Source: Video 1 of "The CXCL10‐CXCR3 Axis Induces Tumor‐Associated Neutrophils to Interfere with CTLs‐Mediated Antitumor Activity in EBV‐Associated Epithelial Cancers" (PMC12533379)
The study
The authors use patient tumour sections, cell co-cultures and mouse xenografts to ask how EBV-positive and EBV-negative nasopharyngeal and gastric cancer cells affect neutrophils, and whether neutrophils affect T-cell killing of tumour cells.

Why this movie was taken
It is one of eight time-lapse videos of neutrophils freshly isolated from healthy human donors and held in a Matrigel/collagen gel with culture supernatant from cancer cells (HK1, HK1-EBV, AGS or AGS-EBV), with or without DNase I, an enzyme that digests DNA. The file's caption gives only the video number and the frames shown carry no label, so which supernatant, and whether DNase I was present, is unsure. Green is SYTOX Green, a dye for DNA outside cells or in cells with leaky membranes; grey appears to be transmitted light. Single panel. Z-stacks were taken every 10 min for 4 h (25 frames). No scale is given.

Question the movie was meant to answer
Does the SYTOX Green signal from neutrophils in this medium change over 4 h, and if so how and where?

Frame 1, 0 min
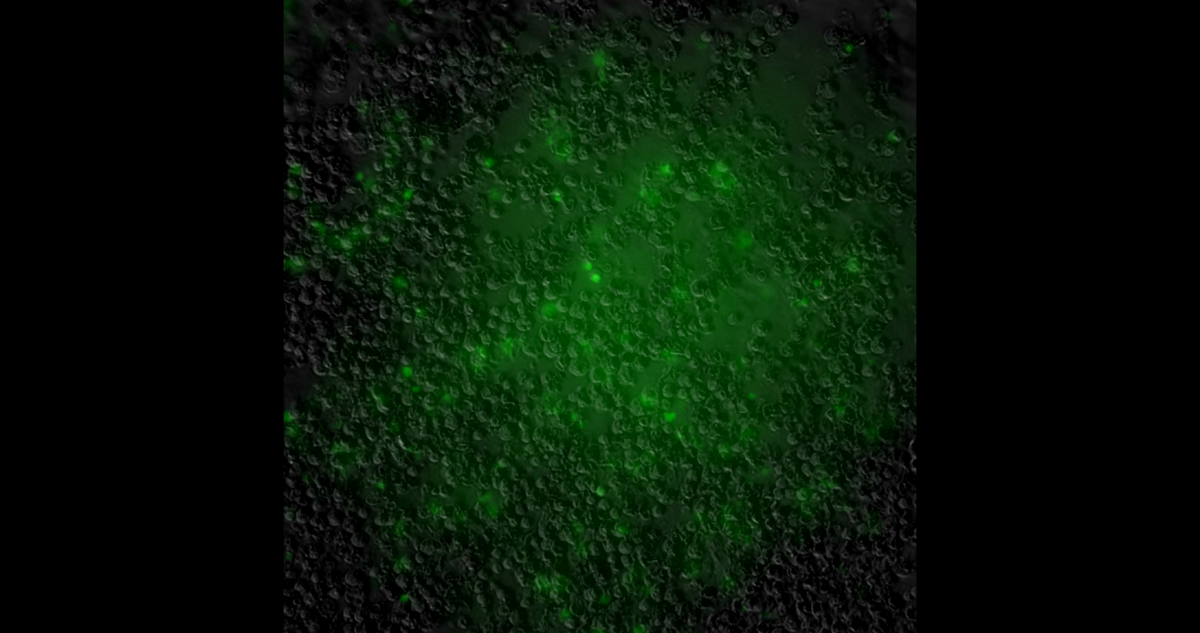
Neutrophils, short-lived blood leukocytes, fill this gel as a crowded population bathed in medium conditioned by cancer cells. Each carries a lobed nucleus and granules loaded with proteases and myeloperoxidase. In other work, strong stimuli make neutrophils decondense their chromatin, often through elastase activity or PAD4 citrullination of histones, and expel it as neutrophil extracellular traps (NETs), usually over one to four hours. SYTOX Green cannot cross an intact membrane, so it reports DNA that has become accessible, whether in a NET or in the nucleus of a leaky, dying cell. The experiment asks whether tumour-secreted factors push these cells that way; if DNase I is present, released DNA could be digested and its signal lost.

At the start, most neutrophils are intact: the packed, rounded cells are largely SYTOX-negative. A scattered minority already exposes DNA. Compact, cell-sized or smaller bright spots are probably nuclei of cells damaged during isolation or embedding, while softer patches could be spread chromatin or labelled cells at other depths in the gel. No clear web of NET fibres is visible. The broad central haze, which also covers cell-free gaps, is probably unbound dye, out-of-focus light or uneven illumination, so it cannot be counted as released DNA.

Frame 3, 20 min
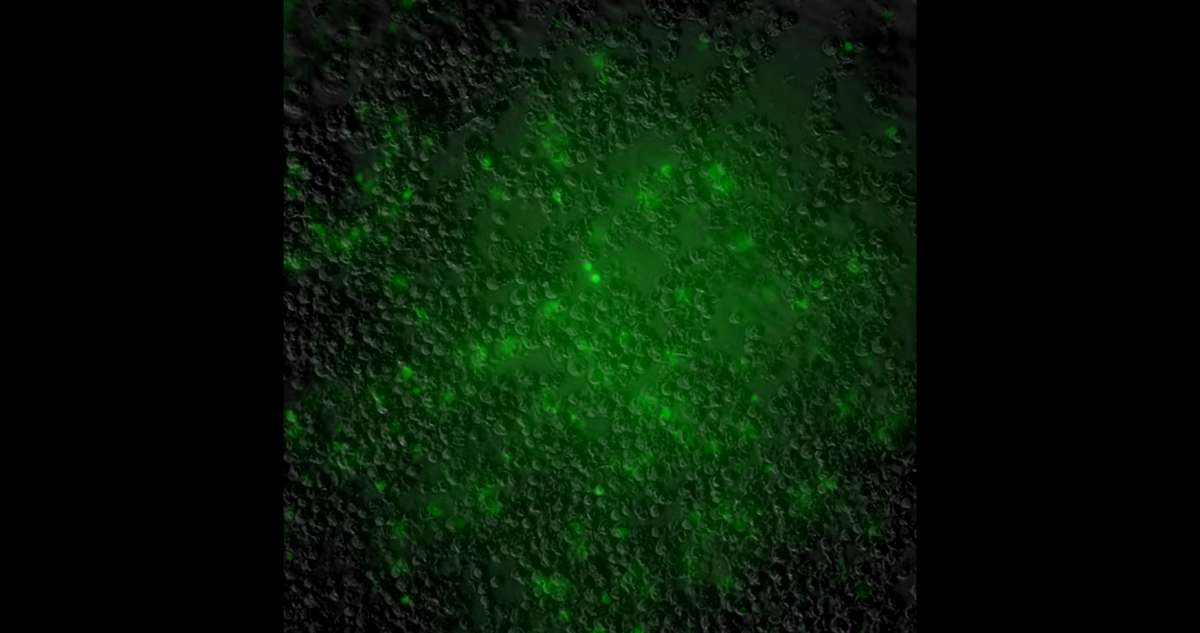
Most neutrophils still keep their membranes sealed against SYTOX after 20 min, so no population-wide wave of DNA release has begun. Those that started permeable mostly brighten in place: about three in five labelled sites gain more than a tenth, none of the original sites goes out, and the haze over cell-free gel rises too. The shared rise is probably dye still soaking through the gel and into DNA that was already open, rather than fresh release. Unlabelled neighbours shift in different directions with little net drift, which fits crawling neutrophils, although some could be moving in depth.

About fourteen additional sites become labelled, scattered through the crowd, among them soft, roughly cell-sized patches in its lower part. These may be single neutrophils losing membrane integrity or loosening their chromatin, but cells drifting into focus or faint nuclei gaining dye would look the same. None extends into fibres, so NET release is not shown. Nor does the persistence of the bright spots rule out DNase I, since the enzyme may reach DNA still packed inside a dead cell poorly.

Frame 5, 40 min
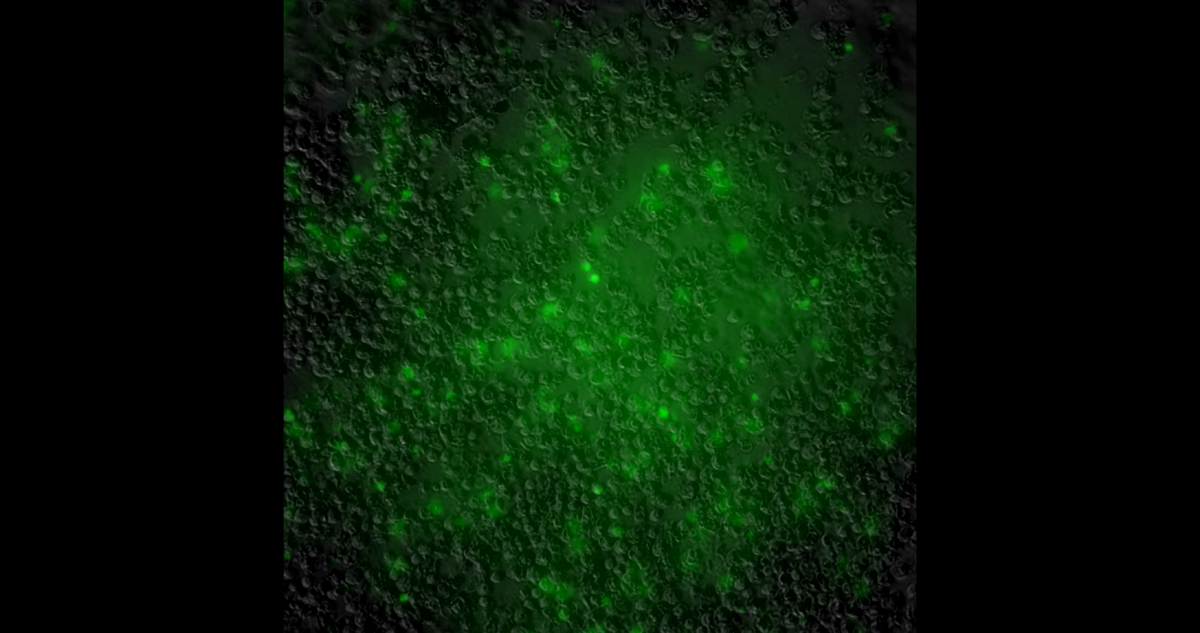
The neutrophil population is still largely holding its membranes closed at 40 min; DNA exposure remains a matter of single cells. The clearest change is one compact source below the centre of the crowd, which brightens by nearly half by 30 min and stays bright at 40 min. SYTOX is probably filling the nucleus of a neutrophil whose membrane has become leakier, with its DNA still confined to less than one cell diameter. General dye uptake cannot explain it alone, since the central pair gains only about a tenth; a local depth shift could contribute.

Several other labelled patches are rounder and softer than the compact points and fill roughly one cell. Transmitted-light detail stays equally sharp, so a general loss of focus is unlikely. Chromatin swelling until it fills a dying neutrophil would look like this, and in PMA-treated neutrophils that step comes before the membrane bursts (PMC6138659); cells lying above or below the focal plane would also look soft. No patch sends out strands or engulfs neighbours, so NET release is still not shown. Unlabelled cells rearrange beyond a very small shared drift, which still fits crawling.

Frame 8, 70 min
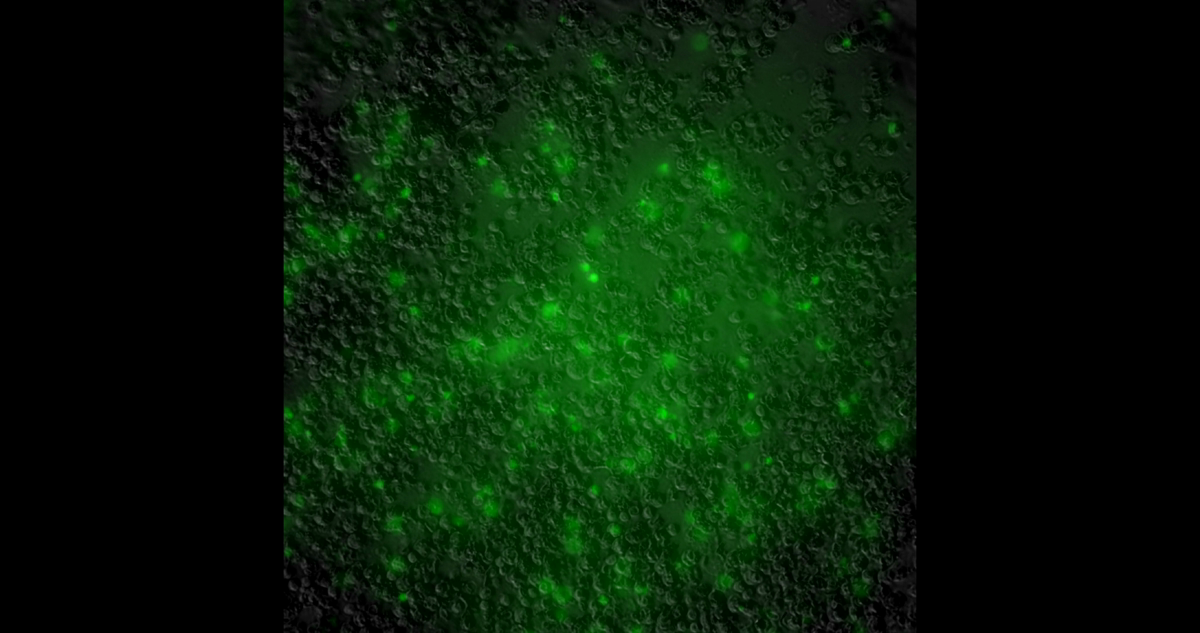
Most neutrophils remain sealed against SYTOX at 70 min, but one soft patch to the left of and below the central pair now behaves differently from the rest. A rounded, roughly cell-wide source until 50 min, it draws out by 60 min into an oblique smear and by 70 min is a little over two cell diameters long at unchanged width, while its brightest part pales. This is the first candidate for DNA spreading beyond one cell: a neutrophil may have decondensed its chromatin and released it into the gel, as in NET formation. Without resolved strands, a leaky cell being pulled or two labelled cells overlapping out of focus remain possible. The labelled cell beside it keeps its shape, so a general focus change explains it less well.

Other neutrophils become labelled slowly and in place. Near the upper edge a round, cell-sized patch keeps brightening without widening, as expected if a membrane leaks gradually and dye fills a nucleus that has swollen to fill the cell, though a cell settling toward focus would do the same. The compact source below the centre slips back slightly from its 40 min peak and then holds, so it gives no sign of its DNA dispersing. The haze over the gel is still rising, as if free dye or out-of-focus label keeps building up.

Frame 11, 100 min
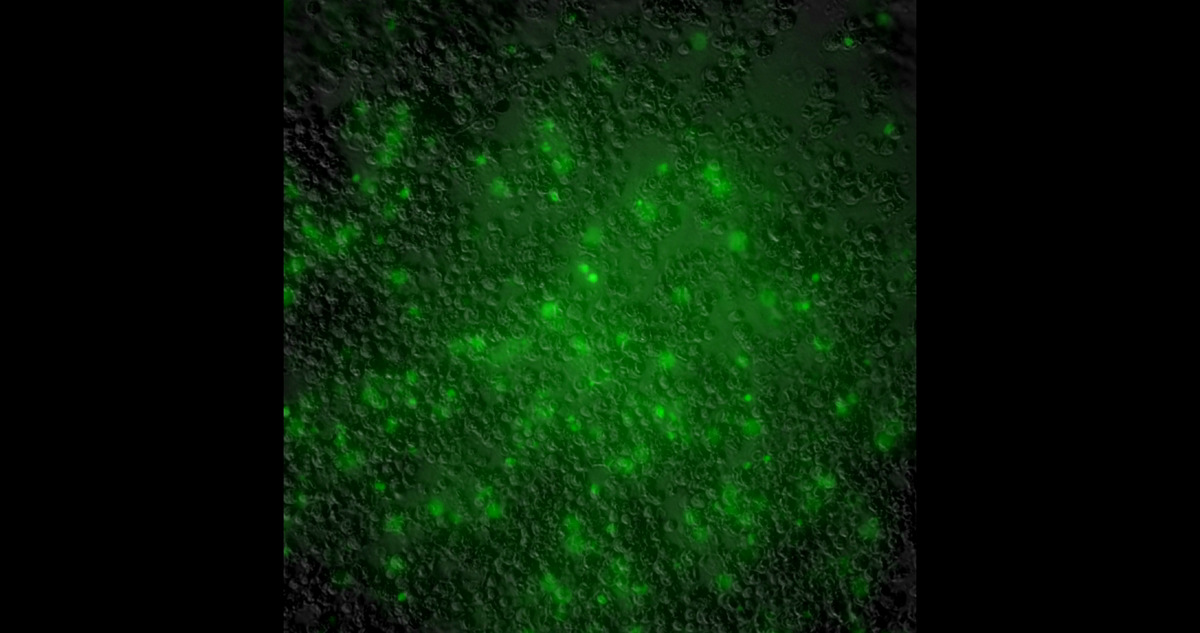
The smear left of and below the central pair, the one candidate for released DNA, stretches slightly to 80 min and then fades: it keeps its oblique outline but is clearly paler by 90 to 100 min, while the labelled cell at its outer end brightens. General bleaching therefore explains the loss poorly. Loosened chromatin may be thinning into the gel or being cut by nucleases, including DNase I if it was added, to which open chromatin is more exposed than packed nuclei. Drift out of focus remains possible, and no strands appear, so NET release is still unproven.

Elsewhere, neutrophils still become labelled one at a time, about four new sites per 10 min. A soft, cell-sized patch that was faint at 70 to 80 min stands out in the lower-left crowd by 90 min and persists, probably a cell turning permeable, though one rising into focus would look similar. The haze over the gel stops rising, so later brightening of single sites is easier to read as local.

Unlabelled neutrophils now move much less between time points than in the first hour. They may be losing motility as they age in the gel, or becoming wedged among neighbours.

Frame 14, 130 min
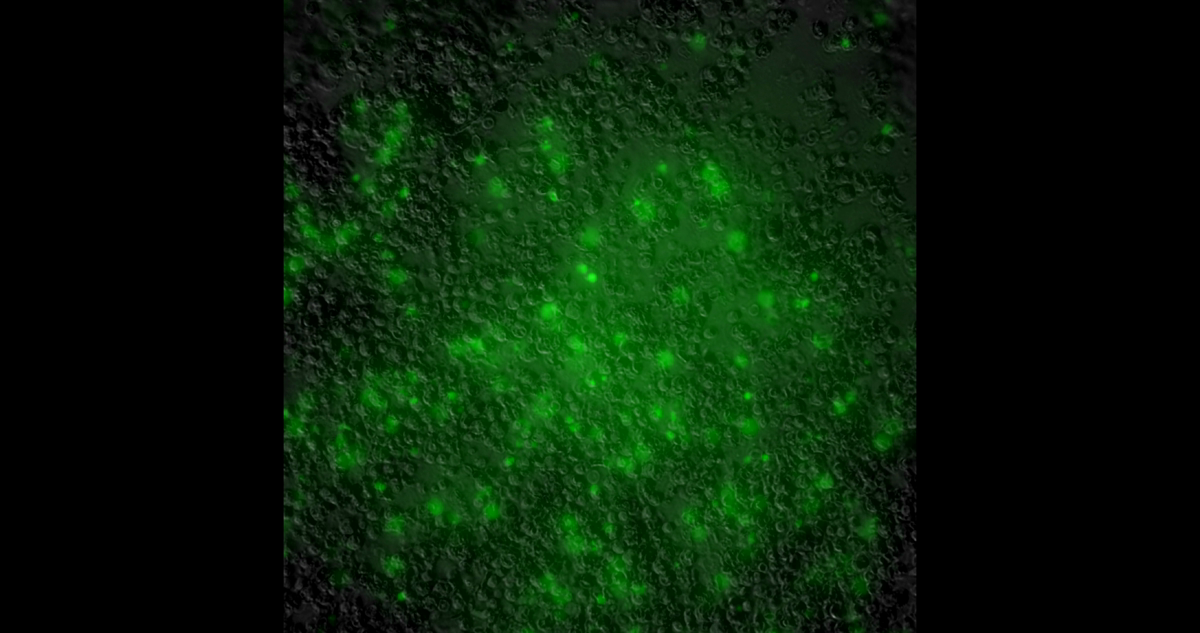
The one candidate for released DNA disappears: the smear left of and below the central pair thins through 110 and 120 min and no longer stands above the haze by 130 min, while the labelled cell at its outer end stays bright. Progressive dilution or digestion of open chromatin would fit, as would material sinking out of focus; either way, no lasting NET has been built there.

Other neutrophils are still exposing DNA, about a dozen new sites in these 30 min. Below the central pair, soft patches lie against each other, and within one of them two sharp points, each much smaller than a cell, stand out by 120 min. A similar tight cluster forms lower in the crowd. These look like condensed lobes or fragments of a single nucleus inside a leaky cell, closer to apoptotic or other non-NET death than to chromatin unwinding, though debris could look the same. In the lower-left crowd, the labelled patch, an oval spot and a small crescent above it form a column of separate cell-sized or smaller sources. Nothing joins them, so leaky cells lying side by side explain the group better than DNA wrapped around cells. Most of the population remains SYTOX-negative.

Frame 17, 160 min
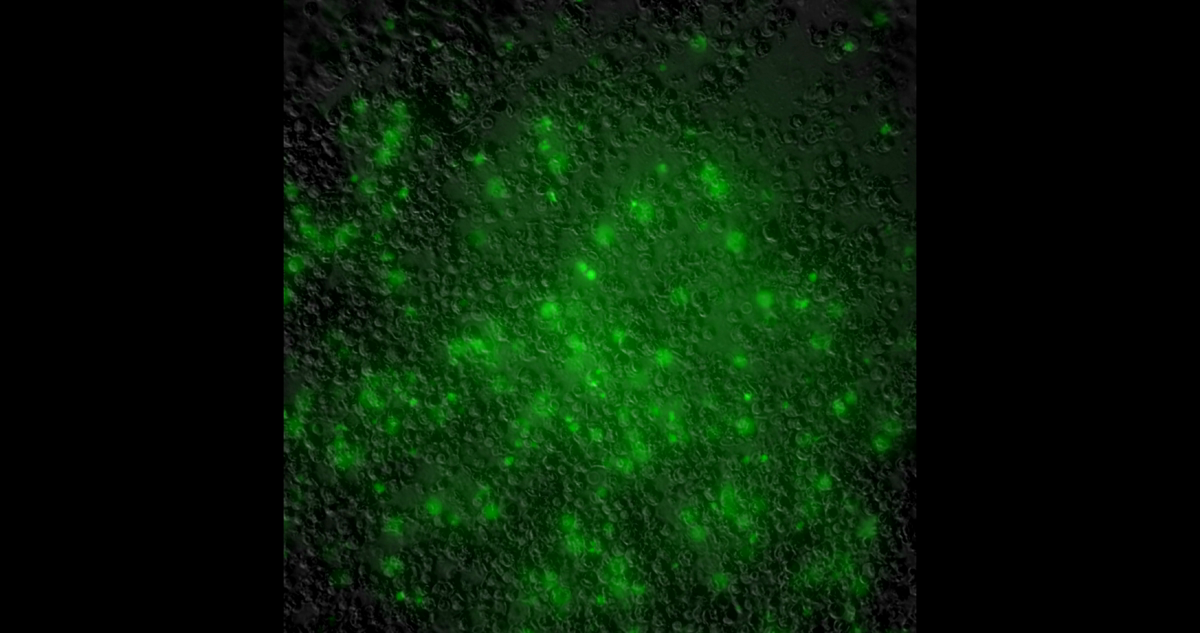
Neutrophils keep exposing DNA one by one, about fifteen new sites in these 30 min, while most of the crowd keeps SYTOX out. Where the early smear's outer end lay, left of and below the central pair, a broad patch forms by 150 min. It is made of rounded, cell-sized areas side by side, the older labelled cell and its neighbours, so several leaky cells explain it better than one spreading sheet of chromatin. Near the lower right edge, faint label that has been building slowly becomes a ring of small lumps about two cell diameters across. That lumpy mesh could be decondensed chromatin between cells, as in NET release, or the nuclei of a few dying cells at different depths; no separate strands are resolved.

The soft labelled patch just above the central pair shifts about one cell diameter after 140 min while that pair barely moves, and it stays round. Crawling neighbours probably pushed or dragged a dying cell, although a motile cell carrying labelled debris is possible. The haze over the gel begins to fall, so overall brightness and the number of DNA-exposing cells now go in opposite directions.

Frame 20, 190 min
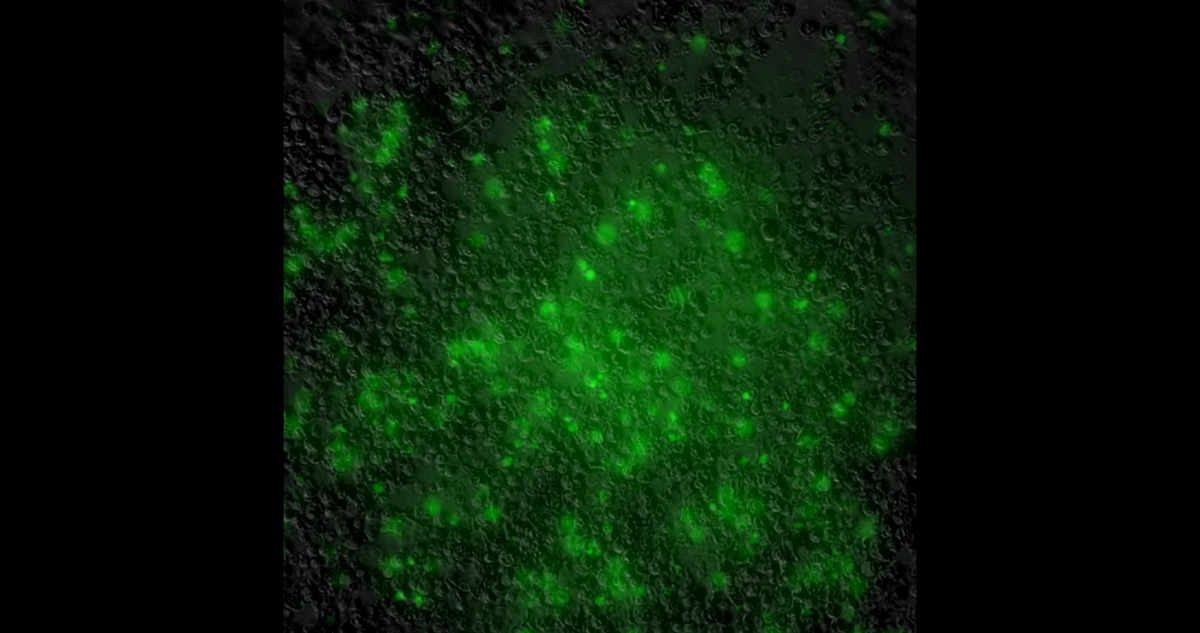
Neutrophil DNA exposure continues at much the same pace, with about seventeen new sites in these 30 min scattered through the crowd, although much of it still excludes SYTOX. A bright, round, cell-sized patch appears to the right of and below the central pair between 170 and 190 min, and others fill in toward the upper left and above the pair. In the lower-left corner two sources become a group of about five, some soft and cell-sized, some sharp and smaller. The round patches fit neutrophils whose membranes give way around swollen chromatin; the sharp points fit condensed nuclei or nuclear fragments. Cells moving into focus could add to either group.

Well below the central pair, neighbouring soft patches brighten and touch but remain distinguishable as rounded cells, so their chromatin has not visibly fused into a shared mass. The patch to the left and the lumpy area near the lower right edge persist. Their labelled DNA, whether nuclear or released, is not clearing as the early smear did, which would fit weak DNase activity, but shielded chromatin could survive the enzyme, so it does not identify the condition. Unlabelled neighbours now shift only slightly between time points.

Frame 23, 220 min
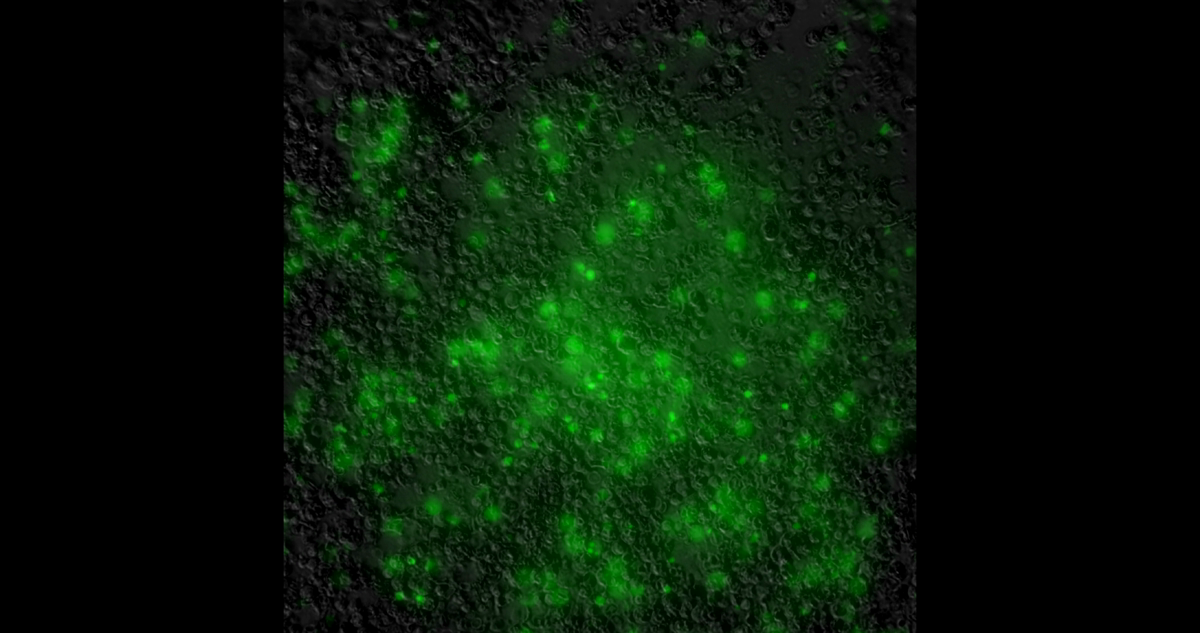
Neutrophils go on exposing DNA through 220 min: nearly every labelled site persists and about twenty more are added, so the slow rise has not stopped. No synchronous wave of membrane failure appears. The lumpy area near the lower right edge brightens by about a third around 210 min without clearly widening, as if more of the DNA held there becomes accessible or comes into focus. The broad patch left of and below the central pair keeps its extent, its DNA probably still held in dead cells.

Among the soft patches to the lower right of centre, a faint round area about one cell wide has appeared beside a rounded source and persists, more like a neighbouring neutrophil turning leaky than chromatin spreading from the first cell. Sharp new points much smaller than a cell appear nearby, probably condensed nuclei or fragments. No strands emerge.

The haze over the gel keeps falling, so it is not fed by the new sites. Unlabelled cells still shift a little, so part of the population may remain alive beside DNA-exposing neighbours, but they move far less than in the first hour.

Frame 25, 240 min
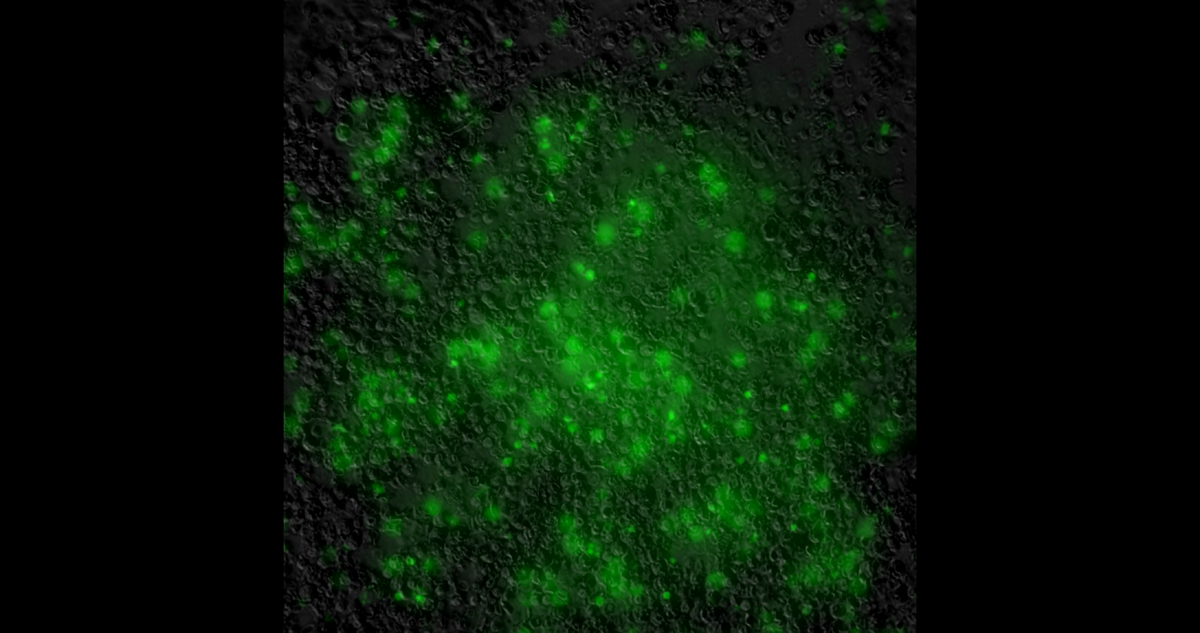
The neutrophils end the 4 h still adding DNA-exposing cells, about thirteen new sites since 220 min, although the total labelled area now grows more slowly. Left of the central pair, the fainter of two adjoining soft patches strengthens by 240 min, and another faint round patch appears above them by 230 min, probably cells whose membranes are becoming leakier or whose chromatin is loosening, though a depth shift could look similar. Beside the labelled column above the pair, a point smaller than a cell and a soft neighbour appear by 230 min and persist. The point could be a condensed nucleus, a nuclear fragment or labelled debris. The broad patches keep their extent, and SYTOX-negative neighbours shift only slightly.

Over the whole movie, accessible DNA increased locally, asynchronously and steadily: labelled sites roughly doubled, one smear appeared and faded, and several wider patches formed, mostly from rounded, cell-sized units lying together. The haze over the gel rose for about 80 min and then fell, so total brightness would miss this rise. NETs may be among the patches, but without resolved strands or a labelled control, neither NET release nor the presence of DNase I can be settled here.

